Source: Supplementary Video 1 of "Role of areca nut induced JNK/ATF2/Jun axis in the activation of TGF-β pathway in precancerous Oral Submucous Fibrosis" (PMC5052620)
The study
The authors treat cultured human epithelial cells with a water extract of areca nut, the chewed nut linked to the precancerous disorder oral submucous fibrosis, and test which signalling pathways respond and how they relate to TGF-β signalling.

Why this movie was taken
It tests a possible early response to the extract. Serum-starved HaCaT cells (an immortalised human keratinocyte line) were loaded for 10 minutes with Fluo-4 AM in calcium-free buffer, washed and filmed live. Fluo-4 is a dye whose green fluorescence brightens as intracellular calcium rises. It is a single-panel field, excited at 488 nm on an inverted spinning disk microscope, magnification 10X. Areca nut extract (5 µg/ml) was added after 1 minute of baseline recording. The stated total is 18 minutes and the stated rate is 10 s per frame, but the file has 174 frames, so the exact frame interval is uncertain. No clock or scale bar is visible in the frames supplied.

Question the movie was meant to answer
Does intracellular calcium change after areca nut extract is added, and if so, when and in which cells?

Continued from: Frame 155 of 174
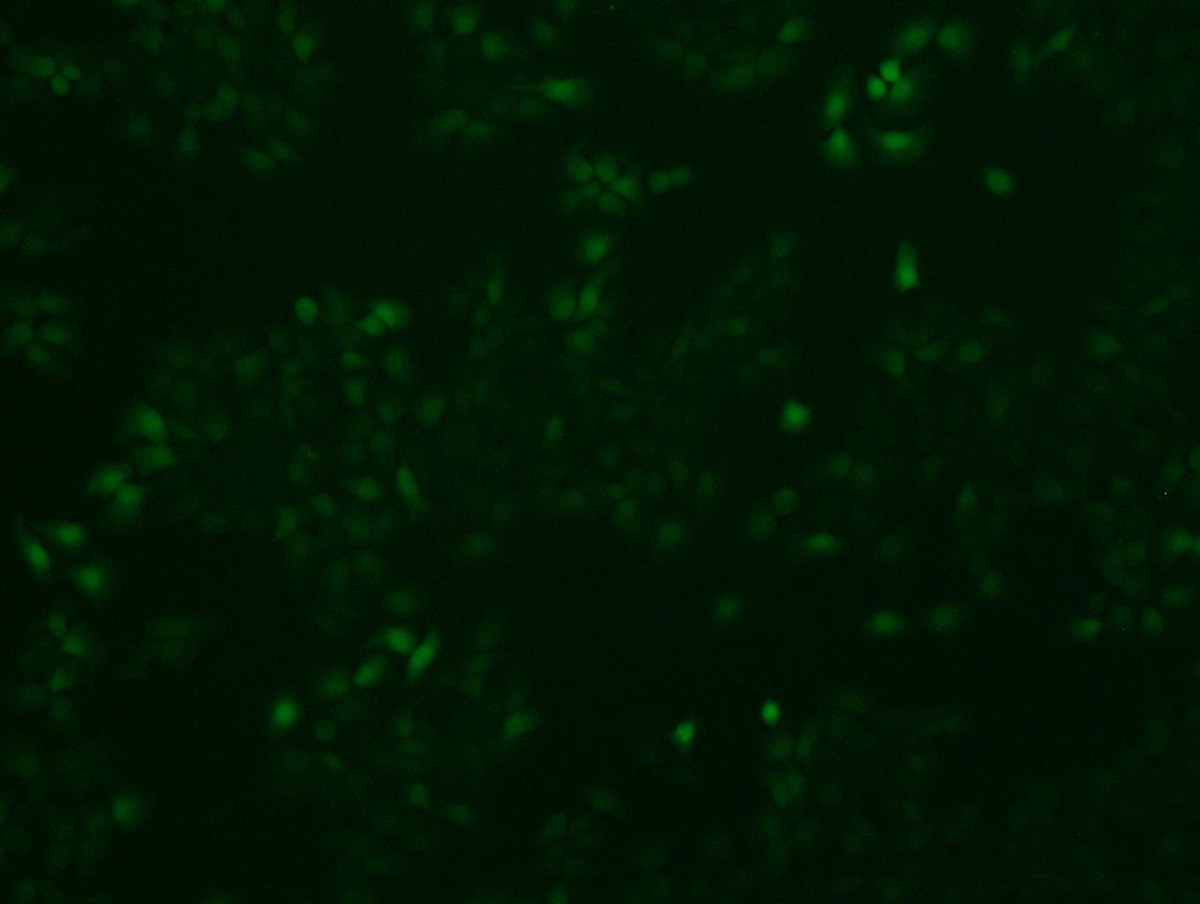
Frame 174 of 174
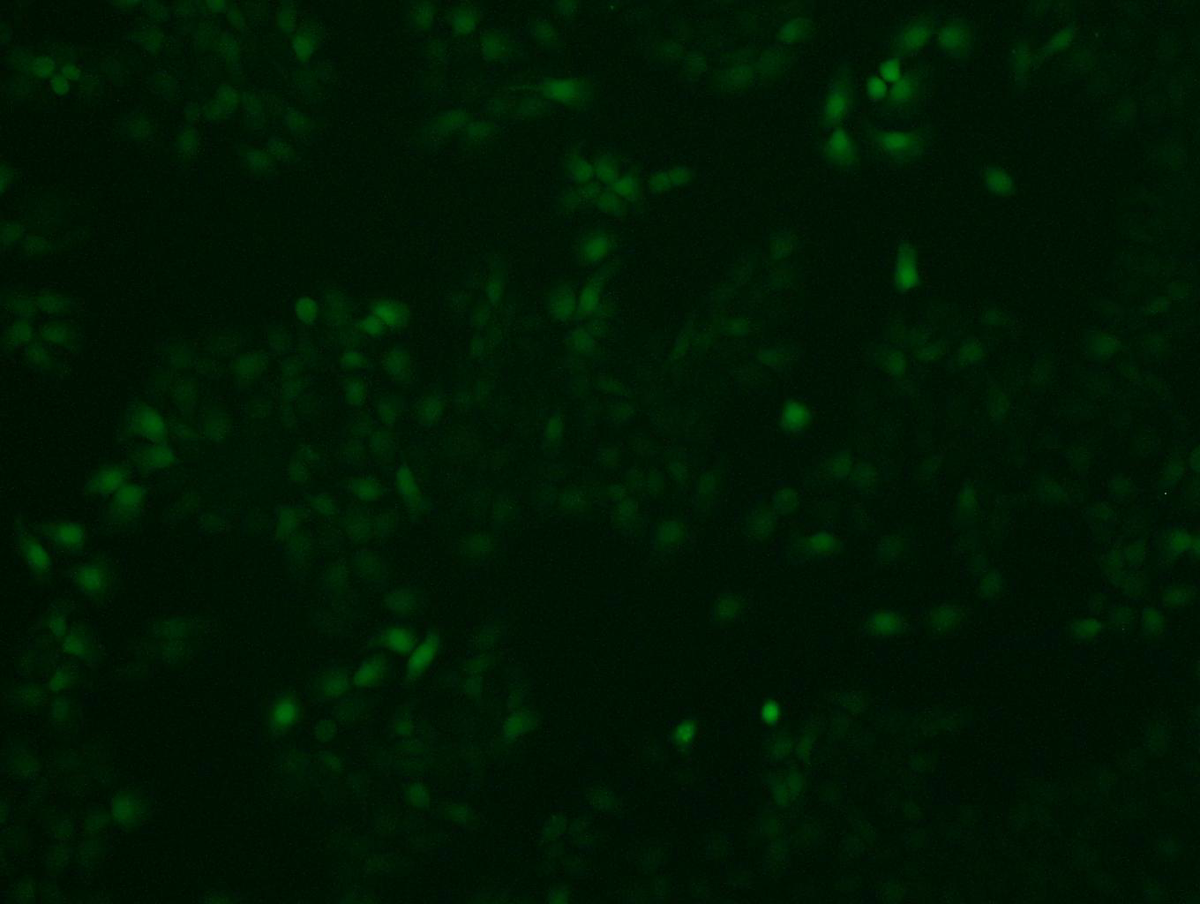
The keratinocytes end the recording almost level, about 17 to 28 minutes after the extract should have arrived, with no new transient that I can see. The brightest loose cells and the leading cells of the upper-right cluster are dimming slowly, while the rosette still creeps upward. The intense rounded cell low in the field has lost about a quarter of its starting signal, and its small neighbour has reached nearly four times its own. So one cell may be heading into calcium overload, but most show no sign of it and none suddenly loses its dye.

Over the whole movie two behaviours overlap. The first is a burst of transients, mostly starting between frames 20 and 60, in about a quarter of the cell positions and in interiors as well as edges. The second is a slow climb that leaves about half of them more than 1.5 times their baseline, and that began in its fastest cells before the extract was due.

The burst, with a quiet start and a delay of a minute or more, is the better candidate for an extract response. However, HaCaT cells also fire spontaneously (PMC3640006), and disturbing them can release ATP, which triggers store release through P2Y2 receptors (PMC3594229). With only a minute of baseline and no vehicle-only addition here, this movie alone cannot assign the burst to the extract.

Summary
Keratinocytes hold cytosolic calcium low by pumping it out of the cell or into the endoplasmic reticulum. Signals that open store or plasma-membrane channels raise it, and Fluo-4 then brightens. Depending on the true frame interval, the extract was due at frames 7 to 11.

Two behaviours overlap. The first is a burst of transients. A rounded pair doubles its signal around frame 21, the corner cluster fires in sequence at frames 31 to 42, and a spindle-shaped cell fires at frames 49 to 58. In all, about a quarter of some 370 cell positions give a transient, nearly always one each. Most start between frames 20 and 60, rise in one to three frames and stay above half height for about 2 to 3 minutes. After frame 67 transients are rare.

The second is a slow climb. It starts in a few loose and clustered cells from the first frames and spreads to many others. It slows from about frame 90 and is nearly level by frame 155, when the earliest climbers are already dimming. About half of the positions end more than 1.5 times their baseline. No wave crosses the whole field.

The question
The movie answers this partly. Fluo-4 signal does change after the expected addition, in many cells rather than a small minority. The transients are the best evidence for real calcium changes, because they rise abruptly and recover, which dye processing cannot do. None appears in the first dozen frames, and the clear ones begin about 1 to 2 minutes after the extract was due. They occur in island interiors and margins, and in faint cells as well as bright ones. Spontaneous HaCaT transients have been described as smaller, repeated and about 13 seconds long (PMC3640006), unlike these.

The slow rise is less certain. Its fastest cells were climbing before the extract was due, at least one of them at almost the same rate, so continuing dye de-esterification could account for much of it. The average climb did steepen after frame 18, so some of it may be calcium. A focus change is unlikely to be the main cause, since isolated cells gained total signal two- to threefold without changing size. Without a vehicle-only addition, a longer baseline or a calcium source test, the movie cannot show that the extract caused either.

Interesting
1. The transients are clustered in time (mostly frames 20 to 60) and nearly all cells fire only once. A shared stimulus with different delays, followed by desensitisation or store depletion, would give this. It could be the extract, or ATP released by the addition itself, which acts through P2Y2 receptors in HaCaT cells (PMC3594229). I am fairly sure of the pattern, not of its cause. A vehicle-only addition and apyrase would separate these.

2. Neighbouring cells tend to fire closer together than chance, by about 17 frames apart against 22 if the times are shuffled. The corner cluster fired in order (frames 31, 36 and 40) but recovered separately, at about frame 49 for the first cell and frame 65 for two others. IP3 through gap junctions or released ATP could couple the starts, while each cell clears its own calcium. My confidence is moderate to low; faster imaging with a gap-junction blocker or apyrase would test it.

3. Low in the field, a small rounded cell brightens nearly fourfold, accelerating late, while its intense neighbour holds until about frame 100 and then fades by about a quarter. The first may be losing calcium control; the second may be losing dye, bleaching or recovering. The opposite trends are clear, but their meaning is uncertain. A viability dye and a calcium-insensitive reference dye would help.

